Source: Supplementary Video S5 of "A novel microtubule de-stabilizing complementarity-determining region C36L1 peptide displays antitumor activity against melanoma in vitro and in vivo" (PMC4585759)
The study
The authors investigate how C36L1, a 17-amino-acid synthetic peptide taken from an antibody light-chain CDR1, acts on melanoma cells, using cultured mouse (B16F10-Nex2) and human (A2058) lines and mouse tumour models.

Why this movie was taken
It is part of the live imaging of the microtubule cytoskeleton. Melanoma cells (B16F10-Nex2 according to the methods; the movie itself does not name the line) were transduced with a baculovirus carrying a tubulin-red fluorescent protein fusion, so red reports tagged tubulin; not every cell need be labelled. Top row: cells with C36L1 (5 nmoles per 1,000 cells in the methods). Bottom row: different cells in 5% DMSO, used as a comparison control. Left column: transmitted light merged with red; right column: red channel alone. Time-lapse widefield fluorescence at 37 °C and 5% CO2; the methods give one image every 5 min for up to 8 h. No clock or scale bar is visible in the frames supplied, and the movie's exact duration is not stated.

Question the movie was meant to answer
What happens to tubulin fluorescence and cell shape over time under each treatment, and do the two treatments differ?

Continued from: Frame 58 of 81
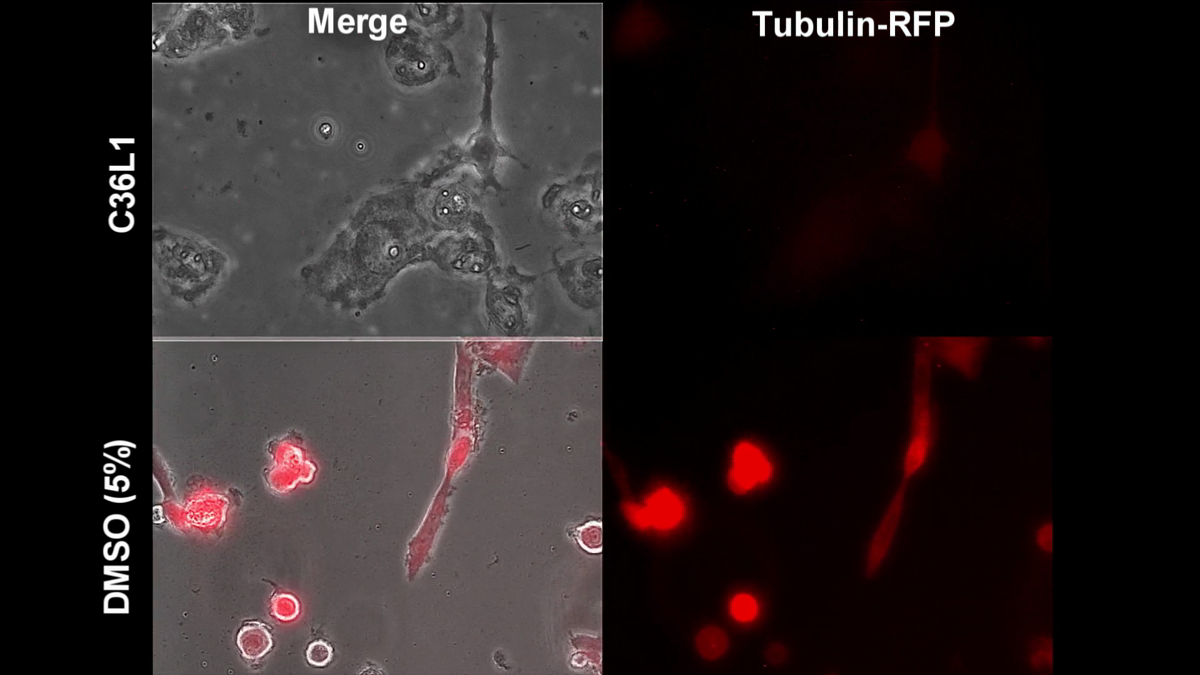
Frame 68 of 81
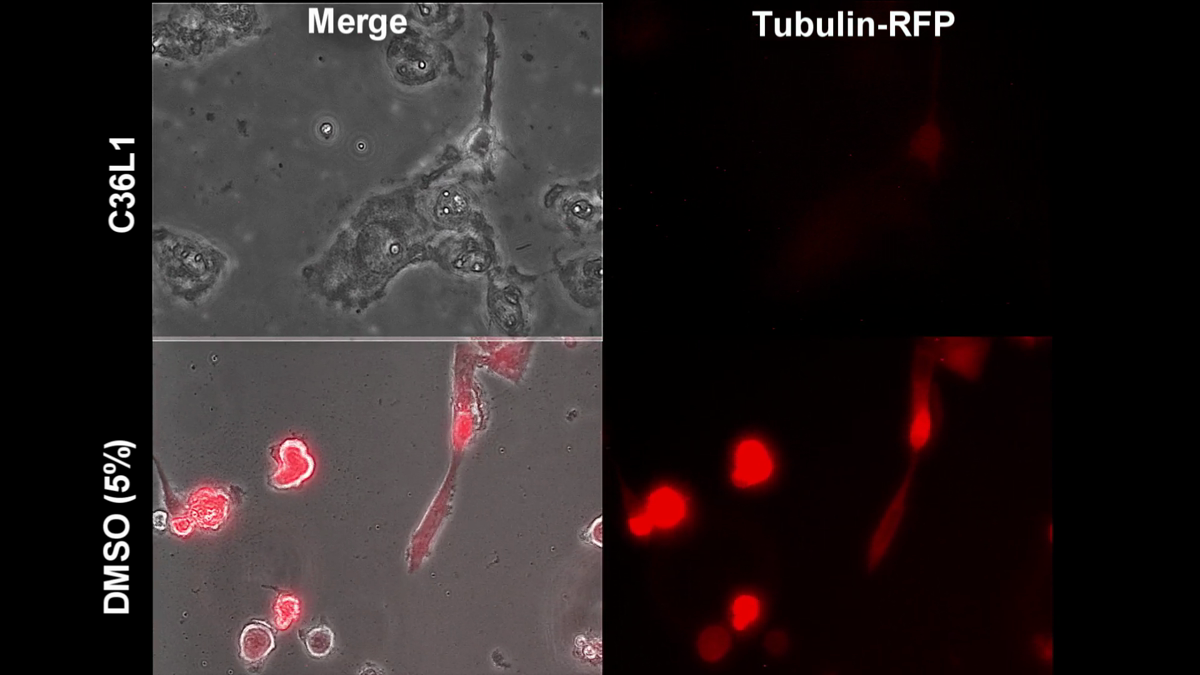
The DMSO-treated cells keep contracting and blebbing, and a previously smooth, brightly labelled round cell now joins them. It held its shape for most of the interval, then abruptly bulged and became smaller and irregular, probably because cortical actomyosin pressure forced out blebs; apoptosis is possible. It keeps intense tubulin, so gross leakage is unlikely. Two nearby round cells lose part of their refractile rims, suggesting flattening or early membrane damage, though focus could contribute.

The three-lobed mass gradually merges into a smoother, heart-shaped body, favouring reversible blebbing over separation. The collapsed large cell's lobe instead rounds up behind a narrow neck, so re-extension now looks less likely. The spindle-shaped cell gathers tubulin into a thicker cell body as its link to the lower end thins, consistent with contraction rather than assembly.

Under C36L1, the surviving branched cell's soma rounds further and becomes refractile, suggesting weakening attachment, but it retains faint tubulin. The ruptured cells remain collapsed, their residual signal fading.

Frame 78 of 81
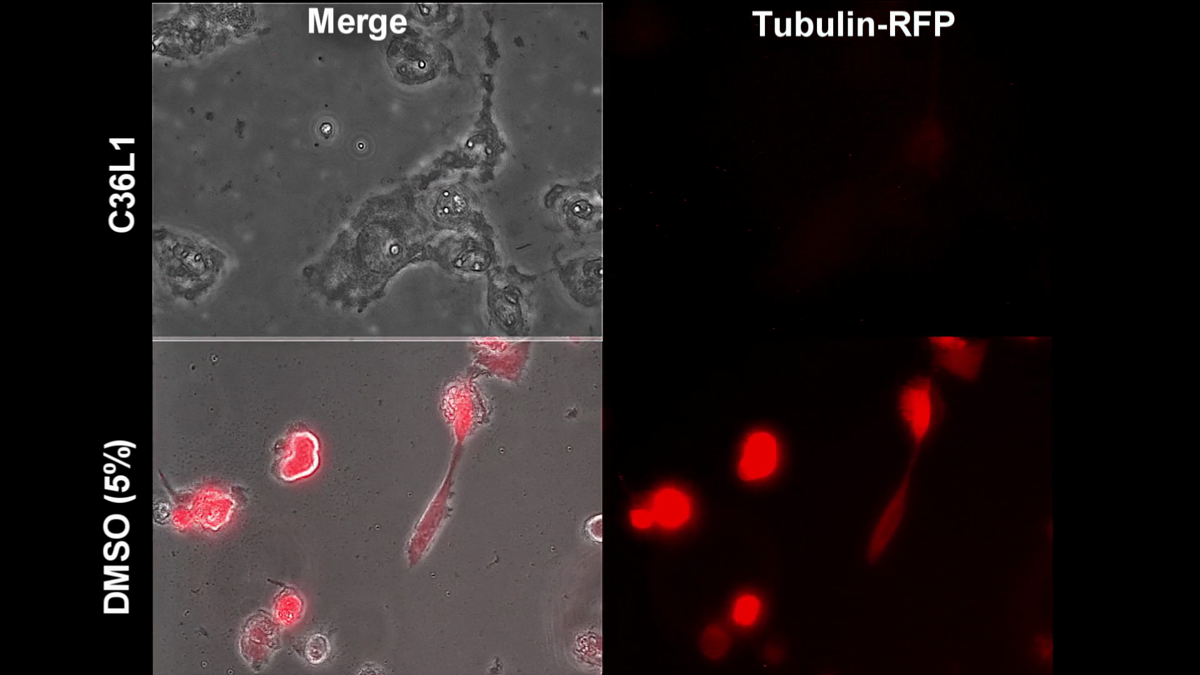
The last tubulin-bearing cell under C36L1 has probably lysed. Its compact soma stayed refractile early in the interval, then abruptly flattened into a swollen, granular body with an exposed nucleus, while its faint tubulin dimmed and its long process became beaded and broken. This sequence, rounding and then sudden paling, supports membrane failure after retraction. It cannot show whether microtubule loss came first, because no fibres were resolvable.

In DMSO, the spindle-shaped cell held on until late, then lost its upper attachment and recoiled into a lumpy, blebbing soma, still anchored by its thin lower process. Its bright tubulin fits concentration by contraction. The cell above had turned lumpy just before. The smaller bright round cell bulged briefly, then became compact again.

One dim round DMSO cell lost its refractile rim and became granular, with weaker tubulin, so early membrane damage now looks likelier than flattening. Lytic-like death is therefore probably not exclusive to C36L1, though most visible DMSO cells retain strong tubulin.

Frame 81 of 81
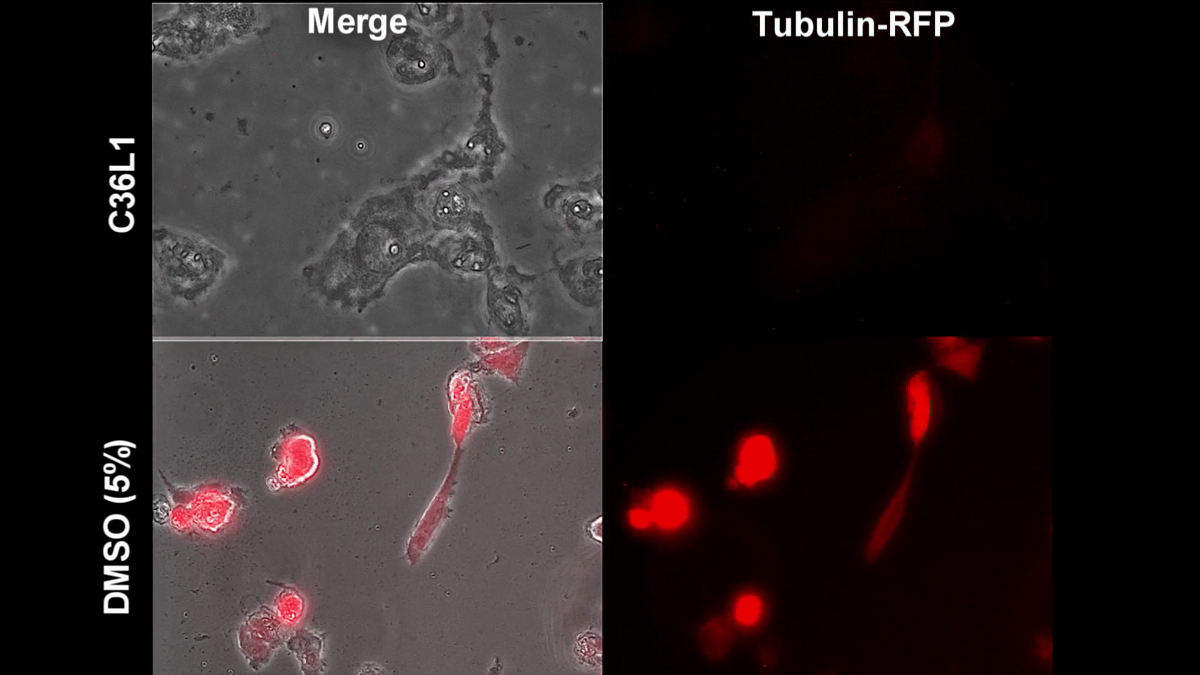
A second dim DMSO-treated cell is probably losing membrane integrity. The small round cell at the edge of the lower cluster loses its refractile rim over successive frames and ends as a flat, granular body, resembling the change seen under C36L1, although its already faint tubulin does not clearly fall. It and the first dim cell to turn granular are the same two cells that rounded, formed spindles and failed to separate. Failed division and death may therefore be linked in this control, or both may follow from the high solvent dose, which is cytotoxic to some other cultured cells at 5% (PMC11654018).

Other DMSO cells remain mechanically active. The recoiled spindle-shaped cell draws its lumpy soma into a narrower, smoother, refractile body, so some blebs were probably reabsorbed. The heart-shaped mass abruptly extrudes small tubulin-containing blebs at its lower edge, consistent with continued cortical contractility.

The C36L1 cells stay collapsed, with almost no tubulin signal. The groups therefore differ mainly in extent: under C36L1, visible cells nearly all look lysed, whereas most labelled DMSO cells contract but retain tubulin. Early fibre loss under C36L1 rests on one cell; focus barely changed, but cell thickening and bleaching remain unresolved, so direct microtubule disruption is plausible but unproven here.

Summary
Melanoma cell shape depends on microtubules, adhesions and actomyosin tension. Frames cannot safely be turned into hours. The C36L1 panel shows about 32 distinct images, each held for two or three frames, while the DMSO panel changes every frame, so the two may not share a clock. If both span the 8 h in the methods, C36L1 images are roughly 15 min apart and DMSO images 5 min.

At frame 1, the strongly labelled C36L1-treated cell had a resolved interphase array. By frame 10 its tapered end had retracted and fibre contrast had fallen by about a third; by frame 20 the contrast had halved. Its neighbours were contracting by frame 20 and paling from about frame 32. Between frames 39 and 40 the cell slumped and lost 60 to 75% of its signal, probably through membrane rupture. A dim labelled neighbour followed by frame 47, and the last branched cell probably lysed between frames 70 and 72.

DMSO-treated cells also rounded, contracted and blebbed. Two formed spindles (frames 14 and 26) and cleaved, but their lobes merged again. The large spread cell collapsed between frames 47 and 48 yet kept intense tubulin. Two dim DMSO cells looked granular by frame 81.

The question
The movie answers partly. Under C36L1, tubulin fluorescence fell almost to background, and cells retracted and then became flat, granular remains (frames 1, 20, 40, 47, 72, 81). In DMSO, most labelled cells became compact but kept strong tubulin (frames 47, 58, 81). Total signal in several rose well before collapse, so continued reporter production may add to thickening. The treatments therefore differ in tubulin retention and extent of lytic-like death, but not in whether cells contract. A companion movie supports this: an untreated labelled cell stays spread and motile and keeps most of its signal over 32 images, while C36L1-treated cells again dim and then abruptly lose tubulin.

Fibre blurring preceded rupture in one cell while debris stayed nearly in focus, which favours microtubule loss over defocus; thickening and bleaching remain possible. A related light-chain CDR1 peptide, Rb44, does depolymerise microtubules (PMC6355703). DMSO interphase fibres were never resolved, though spindles were. Few cells were followed, and expression and illumination differed, so direct action of C36L1 on microtubules is unproven here.

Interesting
First, the C36L1-treated cells contract, then swell and pale abruptly at different times. This could reflect regulated lytic death or secondary necrosis, in which apoptotic cells rupture through NINJ1 (PMC12401683). I am fairly confident of the sequence, but not of the mechanism. Imaging a membrane-impermeant DNA dye with a caspase reporter, plus pathway inhibitors, would distinguish them.

Second, two DMSO cells condense tubulin into spindles and cleave, then become single again (frames 14 to 26 and 26 to 40), and later both turn granular. Failed cytokinesis is likely; I am fairly confident of furrow regression, less of why. Solvent stress or tubulin overexpression could cause it. Imaging labelled chromatin and membrane in untreated, low-DMSO and 5% DMSO cells would test this.

Third, the large DMSO cell collapses between successive images while keeping its tubulin. Sudden adhesion failure under cortical tension is plausible; I am moderately confident. Faster imaging of paxillin and myosin, with and without blebbistatin, would test it.

